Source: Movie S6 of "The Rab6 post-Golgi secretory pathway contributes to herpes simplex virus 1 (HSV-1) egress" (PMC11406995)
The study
The authors use live-cell fluorescence microscopy to follow herpes simplex virus 1 (HSV-1) particles inside infected cells and at the plasma membrane, and ask which Rab-marked vesicles are involved in their release.

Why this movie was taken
It is part of a comparison of different Rab proteins. Rab5 is present on early endosomes and has been implicated in HSV-1 envelopment. Vero cells (African green monkey kidney) were transduced with a non-replicating adenovirus vector expressing mCherry-Rab5a (red) and infected with HSV-1 IH01, which carries pHluorin on the envelope glycoprotein gM (green). pHluorin is quenched in acidic vesicle lumens and fluoresces at the neutral pH outside the cell. Live TIRF microscopy, which excites fluorescence close to the plasma membrane at the glass, beginning at 6 hours post-infection, 37 °C. One panel, red and green merged. No clock or scale bar is visible in the frames supplied; the frame interval is not stated. The file has 544 frames.

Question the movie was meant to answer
What is the relationship, if any, between the Rab5a signal and the gM-pHluorin signal, including at sites of virus exocytosis?

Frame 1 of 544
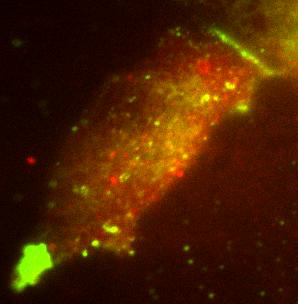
This Vero cell, about six hours into infection, is making HSV-1 particles and has probably begun exporting them. Capsids leaving the nucleus acquire their final envelope at cytoplasmic membranes derived from the trans-Golgi network or endosomes, which places each virion inside a transport vesicle. When that vesicle fuses with the plasma membrane, its acidic lumen meets neutral medium and gM-pHluorin brightens. In earlier work with this virus in Vero cells, exocytosis was a sudden flash that then stayed point-like and mostly immobile [PMC10883806]. Rab5a, a GTPase that recruits tethering effectors to early endosomes, cycles between membrane and cytosol. The test is whether Rab5a arrives with the virus vesicle and is present at fusion.

At this moment mCherry-Rab5a forms a broad haze, probably its cytosolic pool, plus discrete spots that are likely endosomes. Several of these lack obvious gM. Unquenched gM is concentrated in a dense mass at the cell's tapered end and along the contact with its neighbour, probably surface glycoprotein and released virions still attached. Small gM puncta beyond the cell edge may be shed particles on the glass or on adjacent cells. Some spots seem to carry both signals, but the merged display lends gM part of the Rab5a tint: even puncta off the cell look mixed, so a mixed spot over the haze need not contain Rab5a. gM also recycles through endosomes, where mildly acidic pH only partly quenches it. One frame cannot show shared transport or identify a fusion event.

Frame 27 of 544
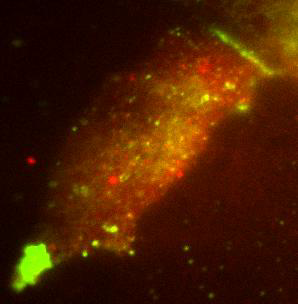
The cell's endosomes split into two behaviours over this interval, while export of new virus stays below what can be identified. Several larger Rab5a-positive structures hold nearly the same positions, so they are probably tethered or confined near the ventral membrane. Smaller Rab5a spots in the cell's middle are lost, and others appear near the end facing the neighbour, as expected if small endosomes move along the cytoskeleton or in and out of the evanescent field.

Most bright gM spots, the dense terminal mass and the contact with the neighbour barely change, which fits surface-held virions or glycoprotein rather than travelling carriers. A small ring-like gM structure stays beside a Rab5a endosome without merging, so proximity here is not shared membrane. In the central haze one faint gM spot brightens and then dims and shifts without a Rab5a spot of its own, and in the neighbouring cell a small gM spot fades out beside the contact. Both look like vesicles passing close to the glass, and I would not call either fusion. No persistent, stationary new gM flash is evident, so Rab5a's presence at exocytosis remains untested.

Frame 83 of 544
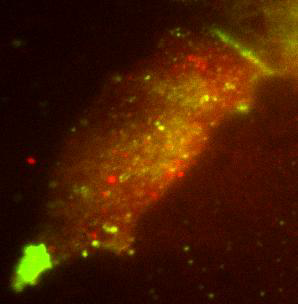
The infected cell lights up a bright gM particle in the central haze, but the particle moves from the start, so it looks more like a carrier than a fixed fusion site. A faint gM spot that had lingered there starts to shift, and within about three frames (around frame 54) a particle brightens strongly on the same path. It moves off at once, rests for about ten frames, then advances to an older, stationary gM spot and ends beside it, still separate. A vesicle that is not fully acidified would brighten and travel like this as it came closer to the glass. A virion released beneath the cell and drifting along the ventral surface is possible, but in earlier work with this virus released particles stayed mostly immobile [PMC10883806].

No distinct Rab5a endosome precedes or accompanies the particle. Once gM's own contribution to the merged signal is allowed for, no Rab5a stands out along its path, although weak recruitment could hide in the haze.

Elsewhere, Rab5a endosomes remodel independently: the patch near the neighbouring cell becomes an elongated cluster and new spots appear along the concave edge, without matching gM flashes. The ring-like gM structure still lies unmerged beside its Rab5a endosome.

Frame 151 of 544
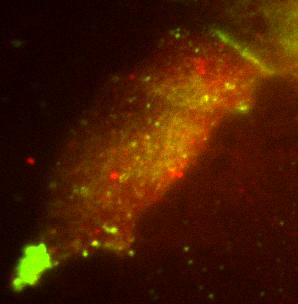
The candidate virus particle keeps travelling instead of staying beside the older gM spot. It passes that stationary neighbour, slows, then arrests by about frame 103 farther toward the broad, convex margin and stays there, dimmer. A virion released beneath the cell could drift until it stuck to membrane or glass, but an incompletely acidified carrier moved by motors and then tethered would look much the same. No Rab5a spot travels with it. Its mixed signal becomes mostly gM as it leaves the central haze, which supports background overlap.

The large Rab5a endosome beside the gM ring drops to about a third of its brightness within some ten frames, then a similar one recovers more gradually and edges closer while the ring persists, so the two are probably separate compartments. The endosome may have left the evanescent field, or another replaced it. Near the neighbour contact a gM spot brightens, elongates and travels toward the contact before it is lost, as a carrier would rather than a fused vesicle. A small new gM spot nearer the cell's upper margin also has no clear Rab5a partner and is not a proven fusion.

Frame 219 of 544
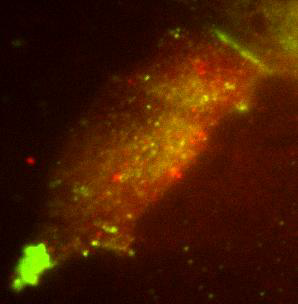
The infected cell now gives its first good exocytosis candidate, together with several weaker gM signals. In its central haze, at about frame 168, a gM spot appears over some three frames and then stays in place to the end of the interval, dimming somewhat. Fast onset followed by immobility fits a vesicle opening to neutral medium, with the virion or gM remaining at the fusion site. A partly quenched carrier docking from deeper in the cell could look similar, so fusion is probable at best.

A second spot, closer to the concave edge, builds up over about thirty frames and drifts slightly. That slow rise does not fit a fusion flash and is better explained by a structure nearing the membrane. Near the neighbour contact, gM flashes twice at neighbouring positions (about frames 170 and 184), each for under a dozen frames, probably carriers dipping into the evanescent field.

None of these has a distinct Rab5a endosome at onset. A Rab5a cluster grows along the concave edge while the slow spot brightens, but stays separate from it.

The Rab5a endosome beside the gM ring dims by roughly a quarter and edges up against it, while the ring persists. They may be in contact, but the Rab5a signal does not spread around the ring, so fusion between them is not shown.

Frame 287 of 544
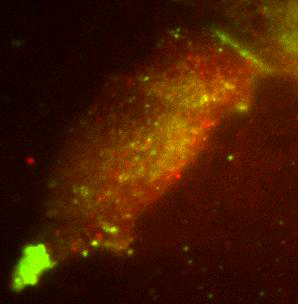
The infected cell gives a second good exocytosis candidate, close to the neighbour contact. At about frame 247 a gM spot rises from nothing over two or three frames and then holds still to the end of the interval without gaining a Rab5a spot, as a virion left at its fusion site would. A docked, incompletely quenched carrier remains possible. Its surroundings show what carriers look like: one gM spot flashes and moves off before it, and another wanders beside it, flickering, before it is lost. A gM spot at the lower concave edge also travels a short way, brightens for about ten frames and goes. These three are movement, not clear fusion.

Beyond the concave edge, a gM particle arrives faint and blurred, shifts, then sharpens and holds still. It is probably an already released virion settling on the glass, or on a thin neighbouring process, so its brightening need not mark exocytosis there.

The Rab5a endosome beside the gM ring fades from view while the ring persists. This strengthens the view that they are separate compartments, although Rab5a could also have dissociated from a shared membrane. Along the concave edge, one Rab5a cluster shrinks to a compact spot and another disperses as signal appears farther along, without matching gM flashes. Endosome remodelling and gM appearance therefore still look uncoupled.

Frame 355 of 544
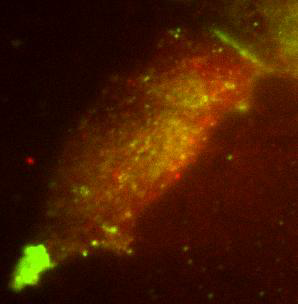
The cell's Rab5a compartment keeps turning over while most established gM spots hold their places, including the stationary candidate beside the neighbour contact. Beside the gM ring the Rab5a signal fades to almost nothing and then, from about frame 320, returns gradually at the same place. A smooth loss and return at one site fits a single tethered endosome that leaves and re-enters the evanescent field, or loses and regains Rab5a; a second endosome docking there is also possible. Along the concave edge one Rab5a cluster intensifies briefly and then disperses, while the compact spot farther along stays put. Rab5a spots near the tapered end are largely lost.

A gM spot appears in the neighbouring cell without a distinct Rab5a partner, a possible fusion or a carrier reaching the membrane. Near the contact another gM particle appears, moves deeper into the cell and is lost within about fifteen frames, so it was probably a carrier. Near the concave edge a faint spot that looks mixed brightens late, but Rab5a there does not rise above the haze as gM does, so it is no evidence of a shared carrier. The gM particle outside the edge stays attached and dims, probably by bleaching, as expected for a settled virion. None of this ties Rab5a to exocytosis.

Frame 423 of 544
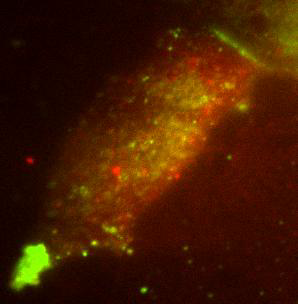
The cell builds up a Rab5a endosome beside the gM ring while new gM signals appear elsewhere without it. The returning Rab5a signal roughly doubles into one of the cell's most prominent spots, probably because the endosome fuses with others, recruits more Rab5a or settles closer to the membrane. It stays compact and distinct from the ring, so a neighbouring compartment remains the best reading.

A bright gM particle appears within about two frames well outside the cell and then stays fixed. It is probably a virion that was already released, landing on the glass, so it does not mark a fusion site. At the corner of the lower concave edge a faint gM spot brightens beside an older one and stays, a possible but slow fusion. Toward the upper margin the particle that had arrested earlier dims, slides about its own width and brightens again, so it is not new. Another gM spot near that margin flashes late and then moves off, and one in the central haze is soon lost; both look like passing carriers. The neighbouring cell's recent spot jumps aside, brightens for a while and disappears, which weakens the case for fusion there. None has a distinct Rab5a partner.

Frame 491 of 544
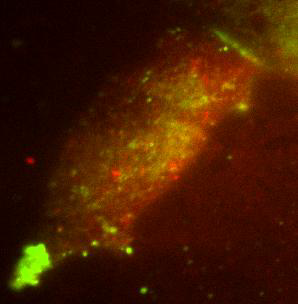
The infected cell produces its brightest exocytosis candidate inside the cell border, again without a distinct Rab5a spot. At about frame 453, a gM spot appears within one or two frames almost on top of the fainter stationary one beside the neighbour contact. It sits there for a few frames, steps about its own width past it toward the contact, and then stays fixed without dimming to the end of the interval. The abrupt onset and final immobility fit a vesicle opening to neutral medium and its virion shifting before it stuck; the early step means a carrier docking at the membrane is not excluded. Rab5a patches brighten in the same end of the cell at about this time, but they lie well away from the spot. One disperses and the other dims without vanishing, so the timing alone does not link them.

Late on, the arrested particle toward the upper margin brightens in place. At the corner of the lower concave edge a gM particle moves along the edge, joins those already there and makes a brighter spot, which is gathering rather than evident fusion.

The Rab5a endosome beside the gM ring stays strong until a slight dip at the end, while another cluster builds along the concave edge without a matching gM flash. Endosome turnover still looks independent of gM appearance.

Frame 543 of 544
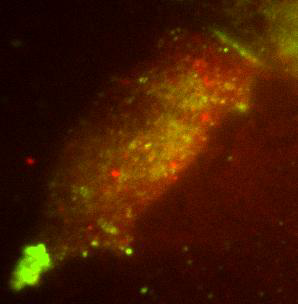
The infected cell ends with its Rab5a endosomes and surface gM still behaving largely independently. The gM spot beside the neighbour contact holds its place and brightness throughout without gaining a Rab5a spot, which strengthens the case for a released virion attached at the surface. A docked carrier is still possible.

Toward the upper margin, the gM particle that had been parked for hundreds of frames starts moving again at about frame 498. It travels to the existing gM pair and joins it by about frame 517; the cluster brightens, then dims sharply, and another gM spot brightens beside it near the end. Travel, long arrest and renewed travel suit a carrier on the cytoskeleton, or a particle tethered to moving membrane, better than a virion fixed where it fused. The changes at this cluster therefore reflect particles moving and regrouping. Spots in the central haze also brighten and regroup.

Rab5a condenses into a compact endosome on the concave edge. Beside the gM ring it dims by about a third and recovers, without spreading around the ring. Rab5a patches persist in the end of the cell facing the neighbour. Late gM spots near them look mixed, but no Rab5a spot underlies them, so haze explains the overlap. The movie therefore shows no consistent Rab5a recruitment at candidate exocytosis sites, but it cannot exclude weak or brief recruitment, or an earlier role in envelopment.

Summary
HSV-1 virions acquire their final envelope inside the cell, and carrier vesicles take them to the plasma membrane. Fusion should brighten gM-pHluorin as the acidic lumen meets neutral medium; in earlier work with this virus in Vero cells the flash was sudden and the particle then mostly immobile [PMC10883806]. Rab5a organises early-endosome tethering and fusion. Recording began about six hours after infection; with no stated frame interval, only frame numbers give times.

From the start, unquenched gM was concentrated at the tapered end and neighbour contact, probably as surface glycoprotein and retained virions. A bright gM particle that lit up near frame 54 moved at once, arrested by frame 103, stayed parked until about 498 and then joined a gM pair near the upper margin by 517, so it was probably a carrier or a mobile tethered particle. Two gM spots appeared quickly and then held still: one in the central haze (frame 168) and one beside the neighbour contact (frame 247). A third, brighter, appeared at frame 453 beside the second, stepped about its own width and stayed to the end. Several other gM spots near the contact flashed and moved off. Meanwhile Rab5a endosomes appeared, clustered and faded, especially along the concave edge and beside a gM ring, without matching gM flashes. Many older gM spots held their places while dimming, probably partly from bleaching.

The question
The movie answers this partly. Most Rab5a endosomes and gM spots behaved independently, and no candidate exocytosis site showed a distinct Rab5a spot before, during or after onset. Frames 168, 247 and 453 show this best. Spots that looked mixed (frames 1, 355 and 543) are weak evidence for shared membrane, because the merged display lends gM part of the Rab5a tint and Rab5a forms a haze; where the late ones were separated, gM stood out and Rab5a did not. By contrast, in the companion Rab6a movie a Rab6a spot is visible before gM brightens at the same place and then fades, so recruitment that strong would be detectable. The evidence argues against prominent Rab5a recruitment at these sites. It cannot exclude weak or brief recruitment hidden in the haze. Nor does it test envelopment deeper in the cell, where knockdown work implicates Rab5 [PMC8262985]. No fusion is proven.

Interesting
First, gM is concentrated at the tapered end and neighbour contact throughout, and two of the three best candidates arise beside that contact. In other Vero cells such accumulations were traced to individual particles leaving at preferred sites [PMC10883806], which probably applies here, although three events are few and retention could add to it. Briefly acidifying the medium would identify exposed gM; bleaching these regions and imaging recovery alongside a capsid label would test new delivery.

Second, a Rab5a signal fades and returns at nearly the same place beside a persistent gM ring (lost near frames 95 and 307, strong by 120 and 390). One tethered endosome moving in depth or cycling its Rab5a explains this at least as well as successive visitors. The ring may be a poorly acidified compartment or surface membrane. I am fairly confident they are separate, less so that they touch. Endocytic tracers, acid quenching and correlative electron microscopy could test this.

Third, gM particles become fixed outside the cell's visible edge (frames 275 and 359). The first approaches faint and blurred before sharpening, which supports landing from the medium; the second simply appears. They are probably released virions on glass or on thin processes that could aid spread. I am moderately confident of landing, unsure of the substrate. Capsid and membrane labels, with medium flow, could separate these possibilities.

